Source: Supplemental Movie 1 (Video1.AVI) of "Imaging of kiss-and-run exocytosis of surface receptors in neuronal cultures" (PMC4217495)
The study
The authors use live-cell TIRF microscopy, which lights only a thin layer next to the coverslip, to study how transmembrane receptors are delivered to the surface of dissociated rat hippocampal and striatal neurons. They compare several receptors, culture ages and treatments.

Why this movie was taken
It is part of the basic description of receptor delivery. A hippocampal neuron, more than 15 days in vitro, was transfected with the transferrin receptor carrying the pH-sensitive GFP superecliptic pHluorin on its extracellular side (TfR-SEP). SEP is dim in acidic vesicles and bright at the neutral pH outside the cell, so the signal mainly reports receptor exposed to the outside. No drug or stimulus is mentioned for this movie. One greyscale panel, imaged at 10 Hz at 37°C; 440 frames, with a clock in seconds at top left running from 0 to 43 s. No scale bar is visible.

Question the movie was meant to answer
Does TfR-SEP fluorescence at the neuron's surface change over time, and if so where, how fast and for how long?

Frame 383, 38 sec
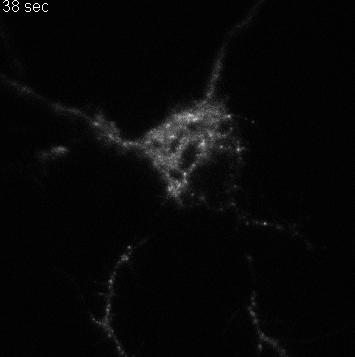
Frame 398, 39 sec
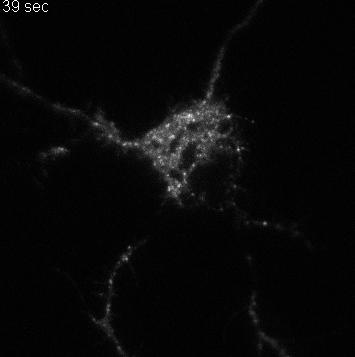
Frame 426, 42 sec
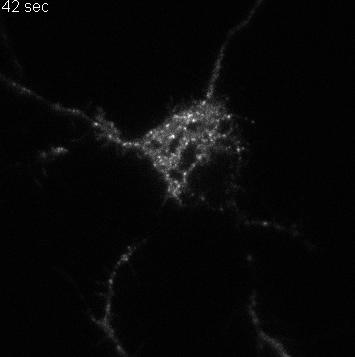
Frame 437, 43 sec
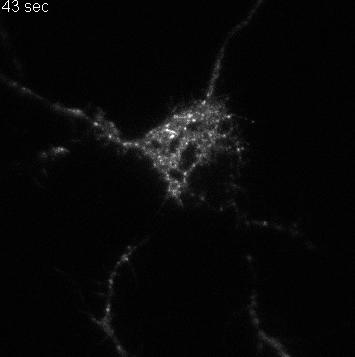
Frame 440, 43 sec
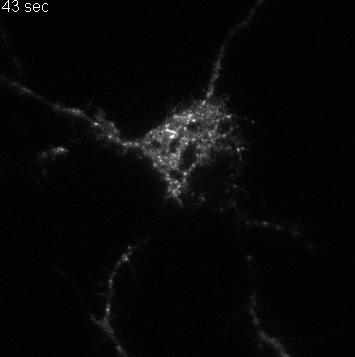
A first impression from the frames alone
A curved TfR-SEP line lights along its whole length within about 0.2 s and stays intact to the end. The frames show a narrow, hooked line that appears at once along its length, keeps its shape and brightness for about 0.3 s, and brightens the adjacent membrane only slightly. Many compact deliveries lose about half their central brightness in that time. Recycling endosomes are known to be tubular, and SEP would brighten throughout a continuous lumen once one fusion pore neutralises it. The inference is a tubular recycling carrier opened directly to the outside, with little receptor escaping yet. A surface fold or an aligned row of clusters moving toward the coverslip is the main alternative. The soma was already sharply focused from about 39 s, so refocusing alone does not easily explain the abrupt onset. The recording ends before its fate is visible.

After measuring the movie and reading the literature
A receptor-filled tube may open whole
In the last half second of one movie of one neuron, a single curved line about 2 micrometres long lights up on the cell's underside almost at once and keeps its shape for about 0.4 s, as a tube-shaped recycling compartment opening to the outside would do, although the tube itself was not tested.

First, what was not tested. One channel and four plateau frames cannot show whether a tube existed before it lit, whether its lumen was open, whether it was one compartment, or whether it later closed. Those need a second tag, an acid pulse and a longer, faster recording. The claim covers 1 event in 1 cell, 1 of 26 events detected in the movie.

Neurons return internalised receptors by fusing endosomal carriers with the surface. TfR-SEP flashes when an acidic carrier opens. The source paper describes flashes that fade and flashes that persist, and attributes the latter to pores that open and close.

What is seen is solid. A narrow arc of about 13 px (roughly 2.3 um) is absent at frame 435, half bright at 436 and bright to the end at 440. Its jump exceeds all 300 same-shaped control regions. It is the most elongated of the 26 events, and two or three point sources do not reproduce it, whereas a row of four or five does. The cell does not move or refocus. Four frames after onset the line holds 0.95 of its maximum; 20 of 25 other events had fallen to 0.25-0.69, and five others also held 0.77 or more (a check traces). A weak halo grows beside the line, unmatched in 300 displaced masks.

Some measurements go the other way. The rise at frame 437 is not uniform: the right part is 15-20% short until 438, so 'all at once' holds only to about 0.2 s. Before onset the arc was a darker trough, which a membrane groove could explain. Much of the described hook is an older neighbouring spot. An earlier retention ratio of mine was cut short by the file end and is replaced.

The best reading is a tube-shaped recycling compartment opening while holding its cargo, about 60%. A connected tubule or fold moving closer to the glass is the main rival, about 20%; a row of carriers opening together, about 13%. The halo speaks for a surface connection but does not prove one.

The paper shows no such line in any figure or supplement, all viewed, but suggests recycling tubules in its Discussion. The nearest opened work shows tubular recycling endosomes fusing with, and continuous with, the surface in HeLaM cells. Jullie 2014 could not be opened. What remains new is one candidate neuronal example, seen at 10 Hz.

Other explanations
1. Already-neutral or surface-connected tubule, or a membrane fold or groove moving closer to the glass (about 20%). For: would light as a line at once; the prior dark trough at the arc fits membrane that was farther away. Against: no shift or refocus, little compensating darkening (one pixel), and a growing halo, which a fold does not predict. Not excluded.
2. Several carriers in a row fusing almost together, or compound fusion (about 13%). For: thirds of the line not exactly in step; four or five spots fit. Against: two or three do not fit, and four or more coincident openings in 0.2 s are unlikely given 26 detected events in 44 s.
3. Point fusion with flow along a groove (about 5%). For: prior trough. Against: along-line SD 4.40, 4.23, 4.35, 4.28 px, no growth after 437.
4. Display, splice or focus artefact (about 2%). Against: checks.

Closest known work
Nearest opened: PMC11839039 (BLTP2 preprint, passages). In HeLaM cells a Rab10-positive tubular recycling endosome reaches the plasma membrane and fuses with it, and such tubules are continuous with the surface. Same: an intact tube joined to the surface. Left as new: a candidate case in a neuron with TfR-SEP, showing near-simultaneous brightening along the line at 10 Hz; tube identity unproven.
PMC4217495 (source, opened): same reporter and cell; retention shown, tubules only suggested.
PMC6705249 (Jullie 2014): tried, not available; the closest neuronal study, so it may already show elongated events.
PMC5525284 (passages): TfR-pHluorin fusion in M10 cells, detected at a point with release modelled; no tubes in passages read.
PMC4571095 (passages): TfR vesicle fusion in HeLa; no tube opening in passages read.
PMC7199855 (passages): Rab8/10/11 tubular structures in HeLa; no fusion imaging in passages read.
PMC10400899 and PMC6605799: nothing on tube-shaped fusion in the returned passages.
Partial fusion of post-Golgi tubules is a recollection only; a check did not return it.

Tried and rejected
Focus or drift, spliced frames and heavy saturation: not found. Two or three point sources: poor fit. Halo by chance: 0 of 300 displaced masks. Travelling front: none after 437, but strict simultaneity also fails at 437. Frames 409 and 429 as repeats: rejected or weak. My first retention ratio of 0.95 'three frames after peak' was cut short by the file end and has been replaced. Moment value at frame 435 is noise.

